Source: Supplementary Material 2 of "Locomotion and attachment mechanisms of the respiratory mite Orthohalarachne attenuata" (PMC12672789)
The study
The authors examine the feet of six-legged larvae of a mite living in the airways of walruses and sea lions, film them walking, and measure their attachment force on several surfaces. Larvae came from a dead zoo walrus. Each foot carries two claws and a soft median pad.

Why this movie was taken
To observe the feet on smooth glass. A live, unlabelled, unrestrained larva moves in a small chamber on a glass coverslip, seen from below by reflection interference contrast microscopy (10x), with the stage moved by hand. In this mode, direct contact with the glass appears as dark spots on a brighter background. Single greyscale view in a round field; recorded at 5400 frames per second, with frame number and time (negative, counting towards zero) printed at the top. No scale bar.

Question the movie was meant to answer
How do the larva's legs and feet move and make contact with smooth glass?

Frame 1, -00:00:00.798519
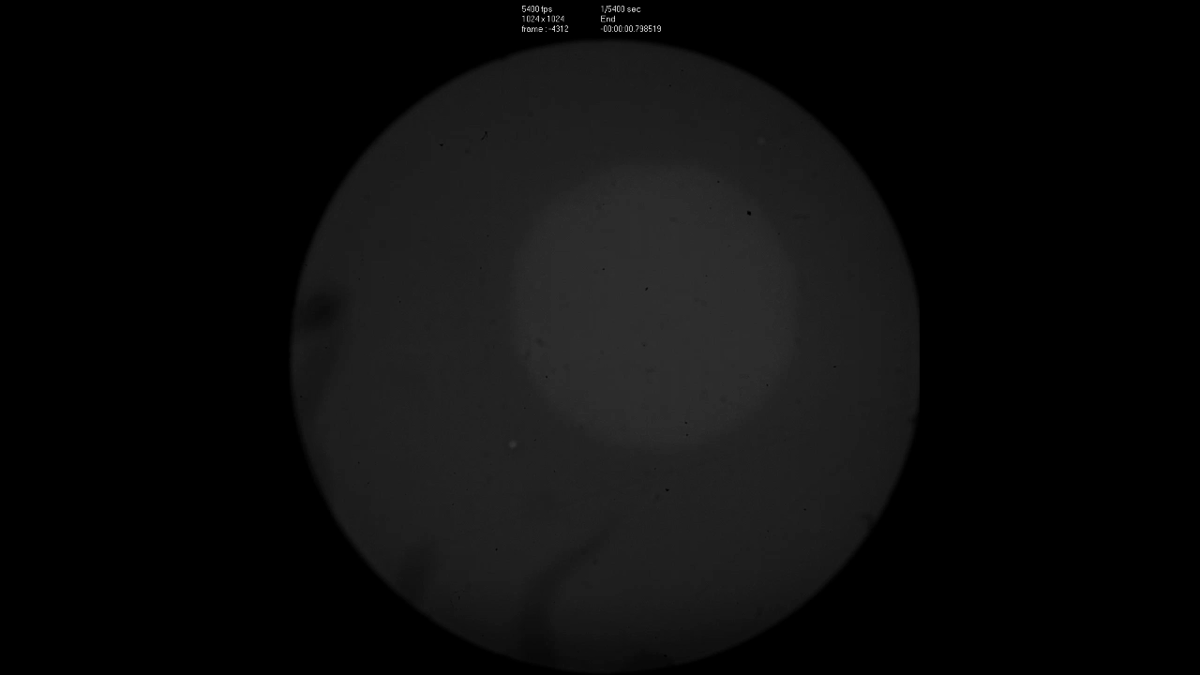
The subject is the six-legged larva of *Orthohalarachne attenuata*, a mite that must hold onto wet airway lining against breathing, sneezing and mucus flow. In this species the larva is the mobile stage that spreads between hosts, while adults stay largely settled in the airways. Each leg ends in two claws and a soft median pad. Claws can hook into soft or rough tissue, but smooth glass gives them almost nothing to grip, so here the pad should carry most of the attachment, probably by moulding closely to the surface, perhaps with the help of a thin fluid film. In walking mites generally, muscles flex the legs and haemolymph pressure helps extend them, and each foot alternates between swing and stance. The experiment asks how the feet place, load and release the pads, since a pad touching glass should darken sharply.

At this moment the larva lies mostly outside the field. One bent, tapering appendage, probably a leg, reaches in; it is diffuse, suggesting that it is held above the glass. Other blurred shadows stand at the field edge, but one frame cannot tell whether they are parts of the animal or things lying on the glass. No foot shows a crisp dark contact; the tiny sharp specks scattered across the field are probably debris. A single frame also cannot show whether the leg is moving.

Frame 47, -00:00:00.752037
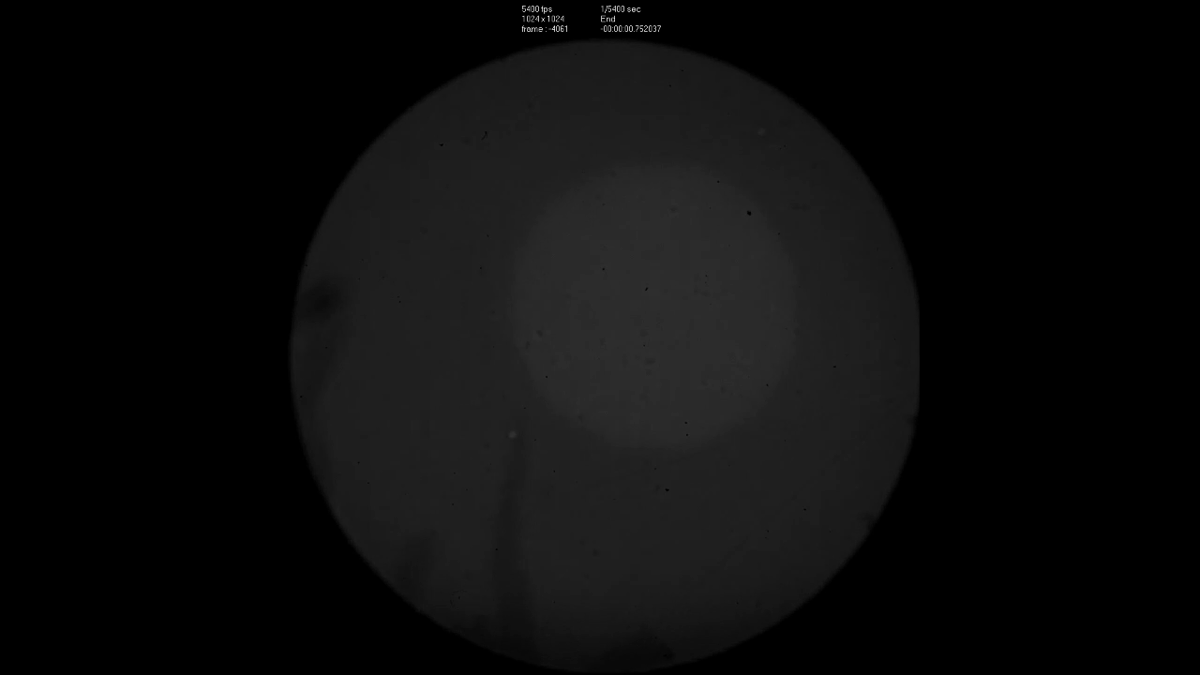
The larva is swinging this leg through the air: in about 46 ms it unfolds from a strong bend to nearly straight, and the tip sweeps sideways and reaches farther out from the body. The bend opens progressively, without a snap, and the leg is almost straight before the interval ends. Marks on the glass drift only slightly, in one common direction, so the hand-moved stage cannot explain this sweep.

Haemolymph pressure probably helps straighten the joints while muscles at the leg base steer it, as in other mites. The leg stays diffuse, with no sharp dark patch at its tip, so I see no pad contact yet. It could be a recovery stroke or a search for a foothold.

The neighbouring shadows shift exactly with the glass and do not change shape, so they are more likely fixed features of the glass than legs. Another dark part becomes more evident at the field edge near the leg base, perhaps body or another leg.

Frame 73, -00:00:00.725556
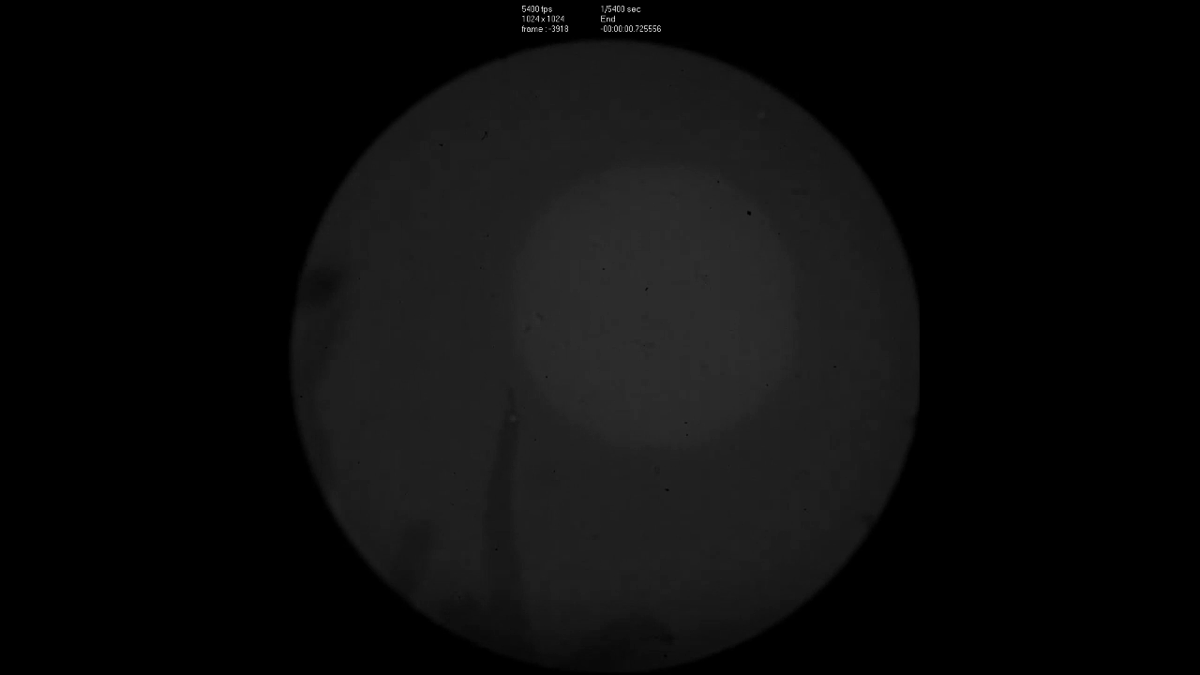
The larva is ending the reach of this leg: the tip swings on sideways for about 12-14 ms, then swings back by a smaller amount and settles over one place on the glass by the end of the interval, with little further extension. This overshoot and return looks like a final correction of foot position, or a brief search, before the foot is lowered. The leg is probably near full reach, with hydraulic extension spent.

A thin stalk becomes visible beyond the blunt end of the leg, probably the terminal part that carries claws and pad; in this species the pad can be extended and withdrawn [PMC11292120]. The stalk sharpens as the tip slows, so the foot is probably coming closer to the glass, but no dark contact patch appears and landing is not shown.

The neighbouring shadows again move only as the glass does, so they say nothing about supporting legs. The dark part near the leg base shows no clear movement of its own.

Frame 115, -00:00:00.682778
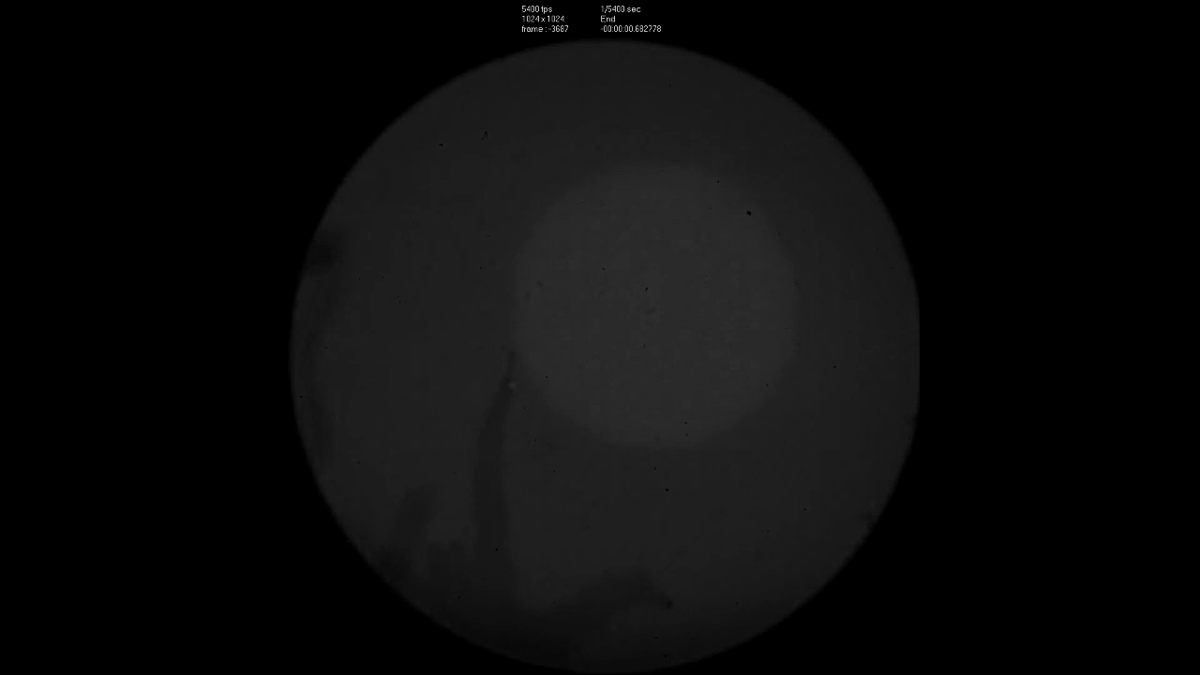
The larva has stopped reaching and now holds the foot nearly still over one place on the glass while the rest of the leg bows sideways. Over about 43 ms the tip, a pale mark beside it and other marks on the glass all shift by about the same amount, so this is the stage moving rather than the leg extending. Only the shaft changes relative to the glass, bending gradually near its middle.

A fixed tip with a moving shaft is what early stance should look like: the pad would hold while the leg flexes and begins to take load. The tip shows no sharp dark patch, though, so contact is only probable; a foot hovering while the joints readjust could look similar.

The dark part near the leg base now shows as a bent appendage, probably another leg. Its small dark tip also travels with the glass, as a planted foot would, and is the best candidate so far for pad or claw contact.

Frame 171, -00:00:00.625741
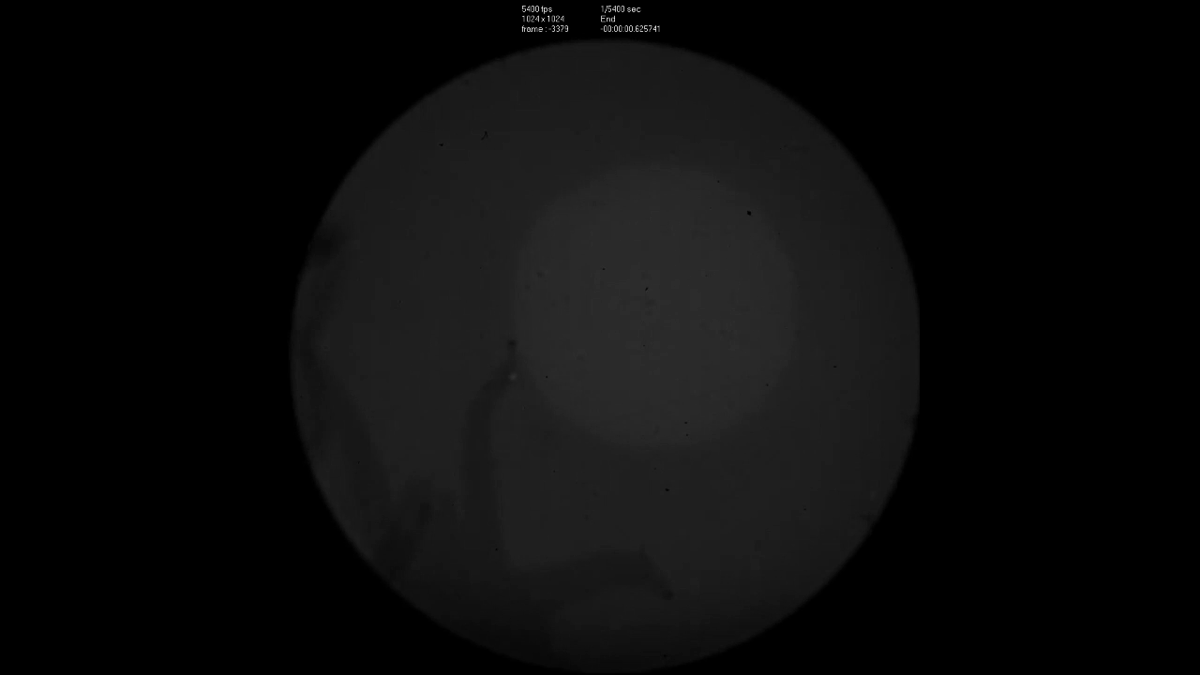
The larva has entered stance on this leg and is now bringing its body forward toward the planted foot. A small, compact dark spot appears at the leg tip and stays there, which is the best sign so far of the pad meeting the glass, although claws could contribute. It darkens over some tens of milliseconds, well after the tip stopped moving, so contact probably builds up gradually. Tip and surrounding marks drift together at first and then almost stop, while the leg keeps folding into a clear knee, so the flexion is real.

The second leg behaves alike: its dark tip holds its place on the glass as its shaft and the body edge move forward. Flexor muscles in the two legs are probably turning pad adhesion into traction, perhaps with other legs pushing out of view.

The lobed part near the leg base advances well beyond the glass drift and is probably the mouthparts with their palps. The bar-like shadow beside it still follows the glass, and the advancing body now slides over it. On the other side of the mouthparts another leg, probably the opposite front leg, swings forward and outward until its end reaches the field edge, so its landing cannot be seen.

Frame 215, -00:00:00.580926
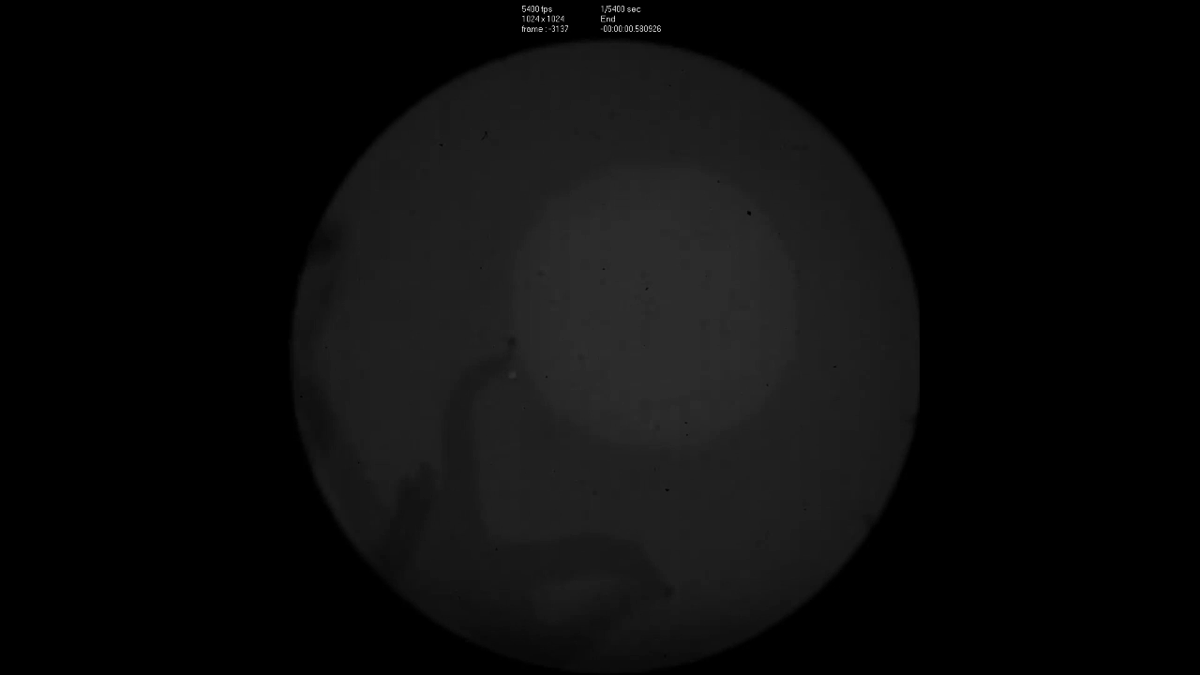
The larva is in its power stroke, pulling its body forward over feet that hold the glass, while a rear leg swings in behind them. Marks on the glass are now almost still, so the motion is the animal's own: over about 45 ms the first leg's dark tip stays in place while its knee folds tighter and its base moves forward and sideways. The second leg's dark tip also holds as its shaft arches and advances. The smooth, gradual folding suggests steady flexor traction against pads that resist shear, although the contact spots are too small to separate pad from claws.

In the second half of the interval the rear leg on this side sweeps into view, strongly bent, and closes from behind on the second foot's hold without yet showing a contact spot of its own.

The lobed front part moves forward with the leg bases, again fitting mouthparts. The opposite front leg now crosses a shadow that was already fixed on the glass, so the darker patch on it is an overlap, not a contact; its foot lies beyond the field edge, and its phase is unknown.

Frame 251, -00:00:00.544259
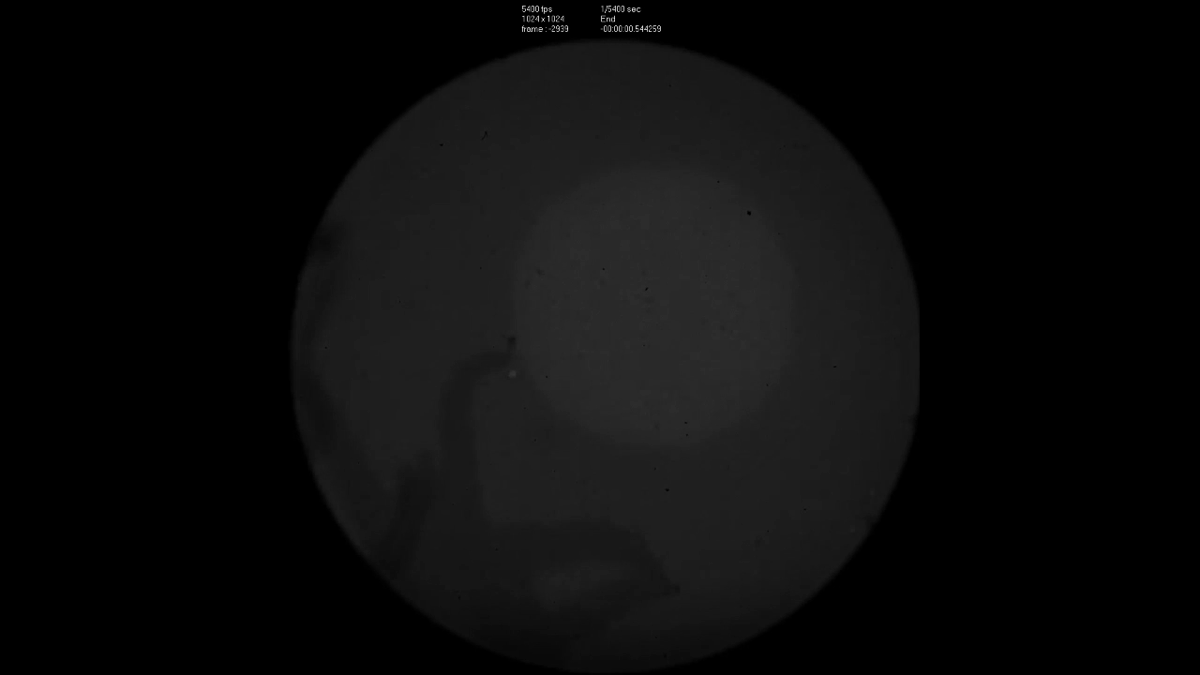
The larva continues its power stroke, and the rear leg plants its foot beside the second foot before that foot lets go. The rear leg closes on the hold within about 15-20 ms; a new dark spot then forms just outside the old one, about one spot-width away, and for roughly 10 ms both are visible together. The second foot's own spot fades over the same time, although its tip has not clearly left. The body's load is probably passing from one foot to the other, but load itself cannot be seen. The rear foot has not taken an empty foothold: it lands next to an occupied one.

The first foot works as a flexible anchor. Over about 37 ms its dark tip stays fixed beside the nearly stationary marks on the glass, while the leg behind it folds more tightly and its outer part turns more sideways. The tip grades from a compact spot into a short, dark stalk set at an angle to the leg. The pad and its terminal joint are probably yielding so that the leg can rotate without peeling the pad off. I cannot separate the pad from the claws or measure contact area.

The lobed front part advances and closes on the first leg, so body progress continues smoothly.

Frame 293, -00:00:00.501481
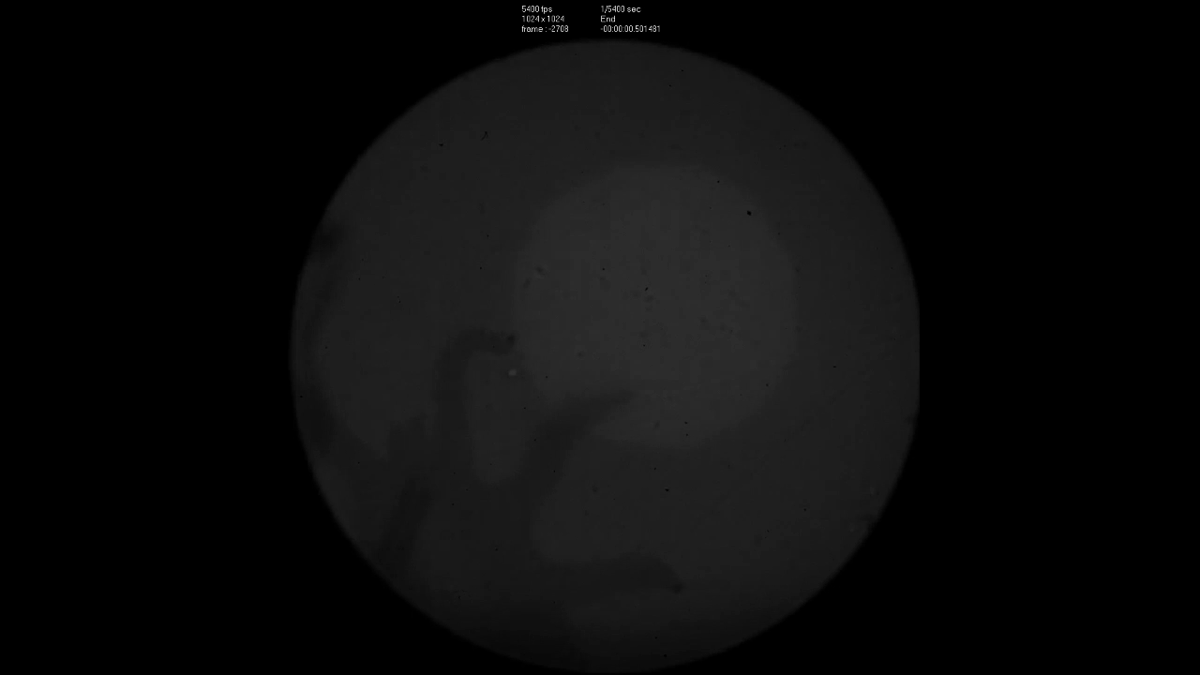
The larva releases the second foot and swings that leg forward while neighbouring feet keep hold. In the first 6 ms or so the tip leaves its contact site, then it sweeps fairly steadily toward the first leg. It stays diffuse, so the pad is probably airborne and has not landed. The quick release suggests the pad peels free without prolonged sticking, though the peeling itself is not resolved.

The release follows the rear foot's landing next to it by only about 10-20 ms. The rear foot's dark spot now stands alone and becomes rounder and darker, so this foot has taken over the hold at almost the same place. Lifting a foot only once its neighbour behind is down would keep this side of the larva attached.

The first leg's tip stays fixed as its knee tightens, and the lobed front part advances over the nearly still glass. With mouthparts probably between this leg and the opposite front leg, the swinging leg is the middle one of three. The opposite side's feet lie out of view, so a strict alternating tripod is not shown.

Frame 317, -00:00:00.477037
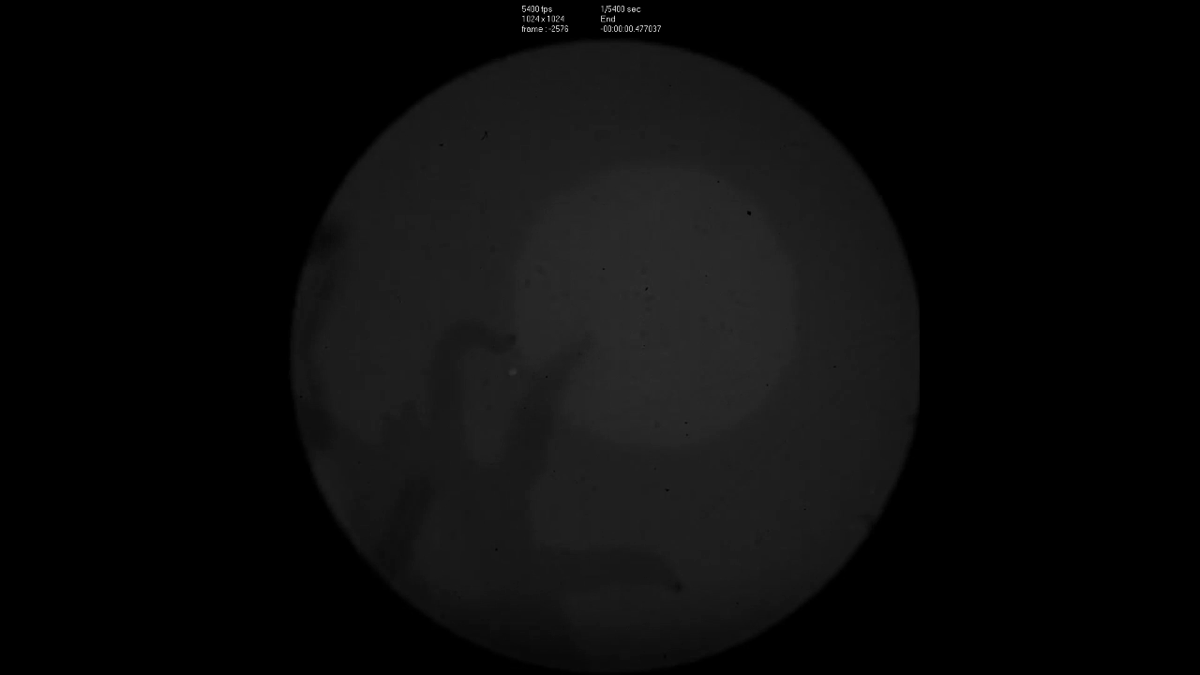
The larva carries the middle leg through the later part of its swing while the planted feet keep the body moving forward. Over about 24 ms the airborne tip sweeps steadily forward and inward, closing roughly 40% of its gap to the first foot, then seems to slow in the last 8 ms or so. It stays faint and tapered with no dark contact spot, so the pad has probably not landed. The slowing could be braking before touchdown, and the path suggests this leg may step near the first foot's hold, as the rear leg did behind it.

Marks on the glass are almost still, and the first leg's dark tip stays fixed beside them as its knee pushes forward and sideways. The rear foot also holds its spot, supporting my reading that it has taken over stance there. The lobed front part advances further. On this side, then, first and rear feet share support while the middle leg swings; which feet hold on the opposite side cannot be seen.

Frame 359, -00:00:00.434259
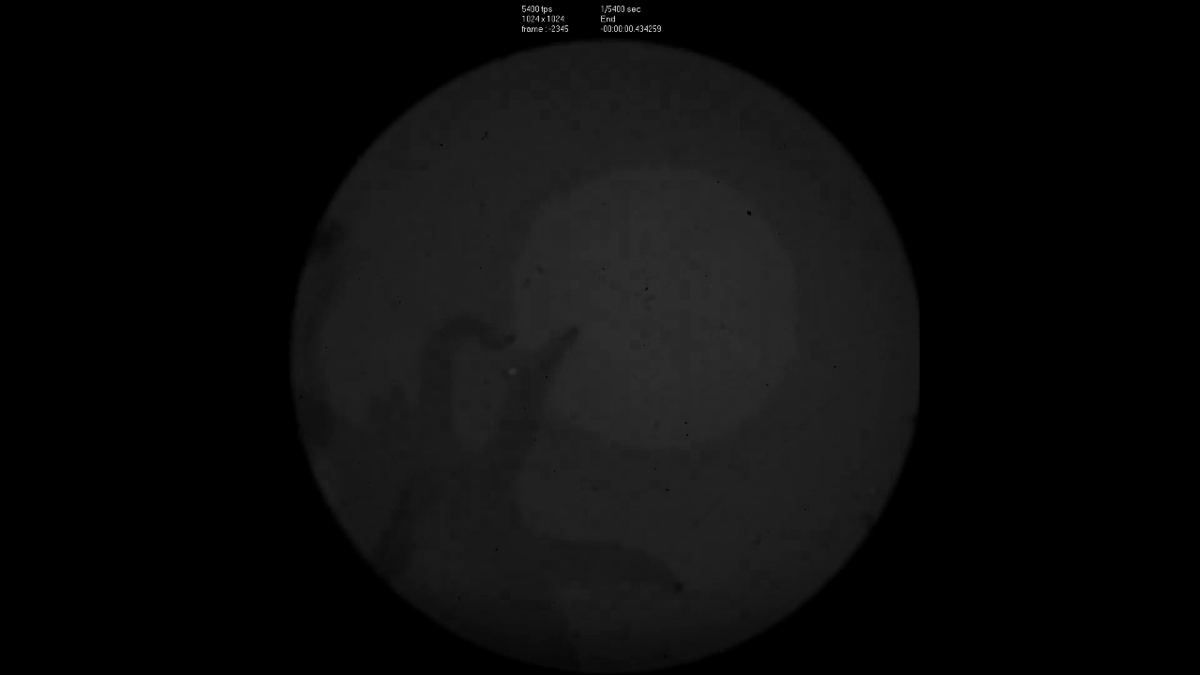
The larva plants the middle leg and moves from swing into shared stance on this side. The tip makes its last short move forward and inward within about 8 ms, nearly stops, then sharpens into a compact dark spot by roughly 20 ms. From there it holds its place on the nearly still glass. Braking first and darkening afterwards suggests that the leg is lowered gently, letting the soft pad settle without a visible bounce or skid, though claws could share the contact.

This foot lands almost level with the first foot but farther out from the body, leaving a clear gap, so the two do not share a foothold.

The first foot stays anchored while its knee shifts away and the end of the leg hooks more sharply, so its terminal joint still seems to absorb the body's advance. The rear foot also holds as its leg slopes and stretches behind the body, probably adding push. The lobed front part keeps moving forward. Three feet on this side now show contact spots, and none releases.

